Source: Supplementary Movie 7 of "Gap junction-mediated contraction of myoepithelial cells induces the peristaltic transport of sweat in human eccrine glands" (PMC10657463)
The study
The authors isolate eccrine glands from fresh human postoperative skin, live-stain them, and use time-lapse 3D confocal imaging to study movement of the coiled portion under drugs that act on cholinergic signalling.

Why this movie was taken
It is the atropine condition, paired with Movie 6 (pilocarpine without atropine). Atropine, a muscarinic receptor antagonist (10 µM in Methods), was added 30 min before pilocarpine, a cholinergic agonist (10 mM), which the matching figure places at 10:00. Nuclei are stained with Hoechst 33342. Left: original image of the nuclei. Right: the starting time point in green merged with the current time point in magenta; overlap looks white, and separated green and magenta mean the two images differ. The printed clock appears to be min:s, running from 01:00 to 28:00, about 30 s per frame. No scale bar. The matching figure concerns the secretory duct, but nothing in the frames is labelled.

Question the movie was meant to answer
With atropine present, do the nuclei change position after pilocarpine is added, and if so when, where and how far?

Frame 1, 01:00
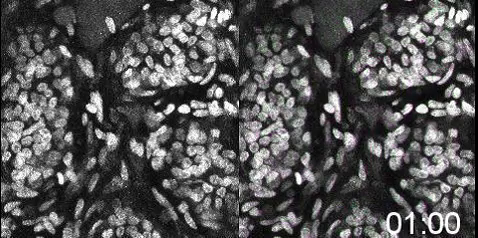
The coil of an eccrine sweat gland is a folded epithelial tube, and this optical plane cuts several of its loops, seen as densely packed groups of rounded Hoechst-stained nuclei. Slender nuclei curve along some tubule edges, where myoepithelial cells or flattened stromal cells could lie; others sit in the sparser tissue between loops and are probably fibroblasts or vascular cells. Hoechst alone cannot settle these identities, or separate secretory tubule from duct.

In skin, sympathetic nerves release acetylcholine onto muscarinic receptors, mainly M3. Through Gq and IP3 these raise calcium, which drives chloride and fluid secretion in secretory cells and contraction in the myoepithelial cells wrapped around the secretory tubule. Contraction would pull on the tubule and carry its nuclei along. Pilocarpine activates these receptors directly, without the nerve; atropine occupies them competitively. The experiment therefore asks whether pilocarpine-induced movement requires muscarinic signalling.

By the stated schedule, the gland has already been in atropine for about 20 minutes, with pilocarpine still nine minutes away. Its nuclei overlap the starting positions almost completely, with only faint fringes, so the tissue is at rest. So soon after the reference, that provides a baseline, not yet evidence of blockade.

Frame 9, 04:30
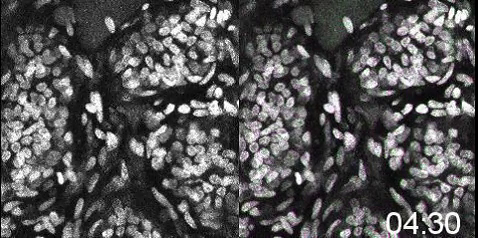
The gland stays close to rest under atropine. Over these three and a half minutes the nuclei in every loop keep their neighbours, the slender nuclei along tubule edges and the clustered nuclei in the stroma keep their shape, and the overlay with the start remains nearly white.

The stillness is not absolute. A very small mismatch builds up, with nuclei displaced by only about a twentieth of a nuclear width on average, and not quite equally: the outer end of the upper loop has moved slightly more than the stroma and lower loop. Slow settling of freshly mounted tissue is a likely cause; weak resting tone in the tubule cannot be excluded. The nucleus-free area between loops loses about 6% of its diffuse signal, which is dimming, not displaced nuclei.

This slow creep is the true baseline, and a drug response would have to exceed it. It does not yet show atropine working. An isolated gland has lost its central nerve drive, so its myoepithelial cells probably receive little acetylcholine and might be equally quiet without the drug. Blockade is tested only when pilocarpine arrives, by the stated schedule about five and a half minutes from now.

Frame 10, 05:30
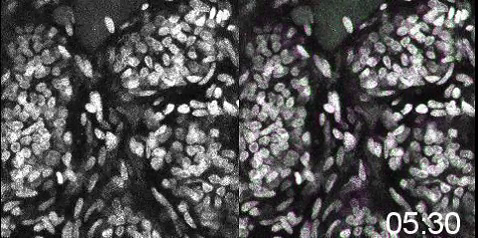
The gland as a whole has shifted slightly, with pilocarpine still about four and a half minutes away by the stated schedule. Since 04:30 epithelial and stromal nuclei have moved together in the same direction, so that they now lie about an eighth of a nuclear width from where they started. The packed epithelial nuclei keep their places relative to one another, and the slender nuclei bordering the tubules neither converge nor slide along the wall, so no contraction is detectable in this plane. A shift shared by tubules and stroma is what a small slip of the gland or stage would produce, whereas a shortening tubule should move mainly its own cells.

A few dim nuclei in the stroma between loops also become easier to see while bright ones beside them stay sharp, so the tissue has probably moved slightly in depth at the same time. It sets a useful limit: after pilocarpine, a shared shift of this kind should not count as a contractile response, whereas a coordinated displacement of neighbouring nuclei relative to the stroma would.

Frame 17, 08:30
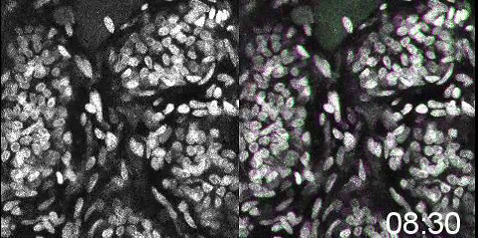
The gland is still without any abrupt movement, with pilocarpine about a minute and a half away by the stated schedule. The shared shift carried the nuclei to almost a fifth of a nuclear width from their start at 07:00 and has since partly reversed. The dim stromal nuclei that had become easier to see are fading again over the same minutes, so sideways slip and depth change probably belong to one small, reversible movement of the tissue rather than to migrating cells.

Beneath that, the tissue is deforming slowly. The outer end of the upper loop has slid about a seventh of a nuclear width relative to the stromal row below it, and the large loop's two ends have drawn slightly together. Epithelial nuclei keep their neighbours and the slender nuclei along the tubule edges keep their curvature. A slow creep that involves several loops and the stroma, and that started before any agonist, fits settling or slight tilting of the gland better than contraction, although weak resting tone could add to it.

The gland therefore approaches the challenge quiet but not perfectly still, and whether atropine contributes to that quiet remains untested.

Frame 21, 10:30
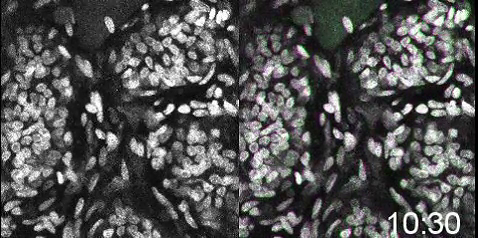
Pilocarpine has now been added by the stated schedule, and about 30 seconds later the gland shows no contraction in this plane. Nuclei in each loop keep their neighbours and spacing, the curved slender nuclei on the upper loop's edge neither straighten nor bunch, and the stromal nuclei between loops hold their line. The shared offset from the start has roughly halved since 08:30, so the gland has been moving back toward its starting position. The slow sliding of the upper loop past the stromal row has continued, to about a sixth of a nuclear width, without quickening at the addition.

Pilocarpine outnumbers atropine a thousandfold here, but atropine's affinity for muscarinic receptors is known to be nanomolar and pilocarpine's roughly micromolar. Atropine could therefore still hold most receptors, keeping Gq and calcium signalling low in any myoepithelial cells.

That remains a prediction: the drug may not yet have diffused through the stroma to the tubule wall. Sustained stillness, compared with the atropine-free movie, would be stronger evidence.

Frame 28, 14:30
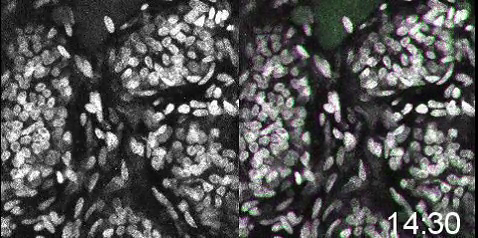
The gland remains without detectable contraction about four and a half minutes after pilocarpine by the stated schedule. The curved slender nuclei along the upper loop keep their curvature and spacing, the row of stromal nuclei beneath them holds its line, and the gap between the two does not narrow. From about 12:00 the whole gland shifts again in the same direction as before pilocarpine, by less than a tenth of a nuclear width, with epithelium and stroma moving together, which suggests drift. The slow relative creep between loops continues at or below its earlier pace instead of accelerating.

The time elapsed weakens slow diffusion as an explanation: a molecule this small should cross about 100 µm of loose tissue within a minute or so, if well mixed in the bath. Isolated human secretory coils are known to contract and raise calcium under a muscarinic agonist, and atropine reduces that calcium response [PMC12061121]. Muscarinic blockade therefore probably explains the lack of a response. An unresponsive gland would look the same, as would duct, which lacks both myoepithelium and M3 receptor staining [PMC12061121].

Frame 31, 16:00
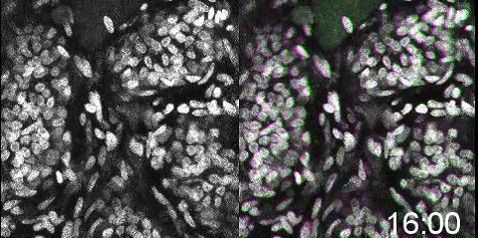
The gland still shows no detectable contraction about six minutes after pilocarpine by the stated schedule. In the lower loop, epithelial nuclei keep their neighbours, while the long, slender nuclei beside it keep their angle and spacing. The bright stromal row above keeps its spacing too, and a shortening tubule should disturb all three.

The main change is another shared movement. All nuclei shift together in the direction seen before pilocarpine, reaching about a fifth of a nuclear width from the start. As they do so, a stromal spindle nucleus loses its narrow outline after 15:00, dim neighbours emerge beside and below it, and the large loop's nuclei change in sharpness. The same pairing of sideways shift and depth change occurred around 07:00 without agonist. Because it affects stroma and epithelium alike, movement of the whole specimen is more likely than local pulling, although weak movement out of the plane remains possible.

Atropine's block is competitive and it leaves muscarinic receptors slowly, so at this dose pilocarpine might gradually capture some of them. Pilocarpine is also usually a partial agonist, so low occupancy would probably drive little calcium signalling. Late breakthrough should appear as growing displacement between loop and stroma, and no quickening of that is visible yet.

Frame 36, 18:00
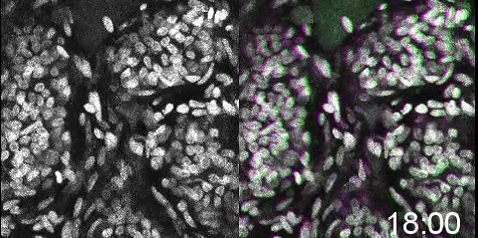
The gland still shows no contractile response about eight minutes after pilocarpine by the stated schedule, although the whole specimen keeps shifting. Its nuclei now lie almost a third of a nuclear width from the start. The curved nuclei at the upper loop's edge keep their shape and spacing, the stromal row below keeps its own spacing, and the gap between them stays open. Dim neighbours continue to emerge around the blurred stromal spindle nucleus, again pointing to a depth change that accompanies the shift.

The offset is clearly unequal: it is about twice as large in the upper loop's outer end as in the stromal row, so uniform drift does not explain all of it. The unequal part is the slow creep that was present before pilocarpine. It has added only a little in the past two minutes, whereas the shared part has grown quickly. Tissue settling or slight tilt could produce it. Weak breakthrough contraction is possible, but it would be expected to steepen the creep, and neighbouring nuclei neither crowd together nor slide past one another. Continued muscarinic blockade remains the likely explanation, provided this gland can respond to pilocarpine without atropine.

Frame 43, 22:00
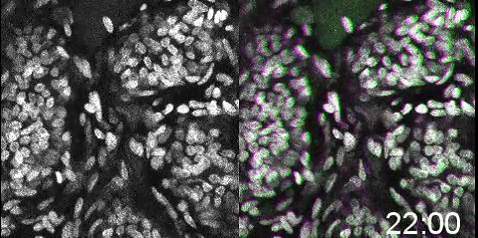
The gland still shows no contractile response about twelve minutes after pilocarpine by the stated schedule. Its chain of stromal nuclei between the upper and lower loops keeps its spacing, and the slender nuclei beside the lower loop keep their angle.

The informative change is a reversal. The shared shift reached its maximum around 19:00 to 19:30, at about a third of a nuclear width overall and half a width in the upper loop's outer end, and the gland has since begun to move back. The stromal spindle nucleus that had faded after 15:00 was most blurred at about the same time and regains its narrow outline by 22:00, while the dim neighbours beside and below it recede. Those cells therefore probably moved out of the optical plane and back with the whole specimen, rather than migrating.

A brief, weak pull followed by relaxation could also do this, but the stroma took part, and epithelial nuclei did not slide together along a tubule. The slow creep between the upper loop and the stroma did not relax with the shift. Breakthrough of atropine's competitive block should make that relative motion build faster, and it has not. Sustained muscarinic blockade thus remains the likely explanation, though this movie alone does not show that the gland could respond.

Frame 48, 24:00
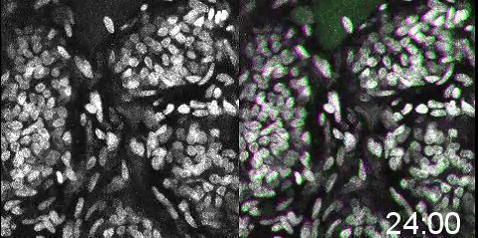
The gland still shows no contractile response about fourteen minutes after pilocarpine by the stated schedule. Since 22:00 its nuclei have moved back together, roughly halving the shared offset from the start. The slender nuclei bordering the upper loop keep their curvature, the stromal chain keeps its spacing and is almost back in place, and the gap between them stays open. The upper loop remains displaced relative to that chain by over a quarter of a nuclear width, because the slow creep does not reverse.

The lack of a sharp response also serves as a control for the addition itself. Ten millimolar pilocarpine, probably given as a salt, would raise osmolarity by roughly 20 mOsm unless balanced, and adding it disturbs the bath, yet neither visibly shrinks nuclei nor abruptly displaces the tubule here. The paired gland filmed without atropine moves far more, so these nonspecific effects are unlikely to explain that movement. Nuclei also keep smooth outlines without condensing or fragmenting, so widespread death is an unlikely cause of the quiet, although intact nuclei do not prove contractile competence. Nuclear positions cannot show whether secretion is blocked too.

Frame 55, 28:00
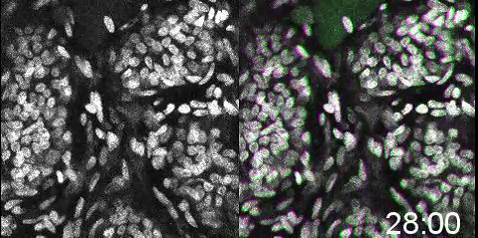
The gland ends the movie without a contractile response, about eighteen minutes after pilocarpine by the stated schedule. Most of the shared shift has reversed, leaving about a tenth of a nuclear width. In the large loop, the cluster of nuclei around an elongated one keeps its arrangement, and a few epithelial nuclei change only in clarity.

The gland has not returned exactly to its starting shape. The stromal row between the upper and lower loops is back in place, but the outer end of the upper loop lies nearly a third of a nuclear width from where it began, the lower loop is slightly displaced the other way, and the large loop is almost 2% shorter along its visible length. More than half of this developed before or within 30 seconds of the scheduled addition, and it proceeded more slowly afterwards. There is thus no displacement timed to pilocarpine and no sign of late breakthrough; passive settling or tilt is the likely cause.

Atropine probably keeps muscarinic receptors occupied, so too little Gq and calcium signalling reaches any myoepithelial cells to shorten them. The paired gland without atropine supports this: its nuclei shift relative to one another by more than a nuclear width in places within five minutes of its first frame. It is a different gland, however, and out-of-plane motion or movement elsewhere in this coil remains untested.

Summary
The eccrine coil is a folded epithelial tube. Isolated human secretory coils are known to raise calcium and contract under muscarinic agonists, and atropine reduces that calcium response [PMC12061121]. Pilocarpine activates these receptors directly, and atropine competes for them.

With atropine present, the gland never contracted visibly: nuclei kept their neighbours and tubule edges kept their curvature. Two slighter motions occurred. First, the whole specimen shifted and returned, with epithelium and stroma moving together: almost a fifth of a nuclear width at 07:00, before the scheduled addition at 10:00, and about a third at 19:00 to 19:30, falling to about a tenth by 28:00. Some nuclei blurred and sharpened in step, so depth probably changed too. Second, the loops crept slowly relative to each other from the first minutes, and this did not quicken after pilocarpine.

Muscarinic blockade probably kept signalling too low for contraction. Hoechst cannot report receptor occupancy, calcium, secretion or cell type.

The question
Largely answered for this plane. Nuclei do change position, but always by about half a nuclear width or less, and with no step at pilocarpine. The relative displacement between regions averaged about a tenth of a nuclear width by 10:30 and under a fifth by 28:00, so it was slower after addition than before. It is greatest between the outer end of the upper loop and the stroma and lower loop. In the paired movie without atropine, the same measure reached most of a nuclear width within five minutes of the first frame, with local shifts of nearly two widths, so a response of that size would have been obvious here. The comparison rests on different glands, neither labelled as duct or secretory tubule; a weak response hidden in the creep, or movement out of the plane, is not excluded.

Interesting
First, the upper loop slides past the stromal row by nearly a third of a nuclear width, with the change concentrated near the gap between them, and the large loop shortens by almost 2%. Both begin before pilocarpine. Passive settling or tilt is my preference, with moderate confidence; weak resting tone is the alternative. Three-dimensional tracking with vehicle-only and graded atropine controls would separate them.

Second, the diffuse signal in the nucleus-free region between the large and upper loops falls progressively, by about 13% at 08:30, 20% at 10:30 and 36% at 28:00, while average signal in the nucleus-rich loops changes by only a few per cent. The cause is unclear: bleaching of autofluorescence, loss of unbound dye, or a change in an adipocyte or fluid space. Lipid and membrane stains, plus an unstained gland, would test this.

Third, curved slender nuclei along the upper loop keep their shape throughout while moving with the loop. They may be myoepithelial, which would make their unchanged curvature informative, but could be stromal; confidence is low. Staining for smooth-muscle actin after imaging, then calcium imaging and atropine washout, would show whether these cells can respond.

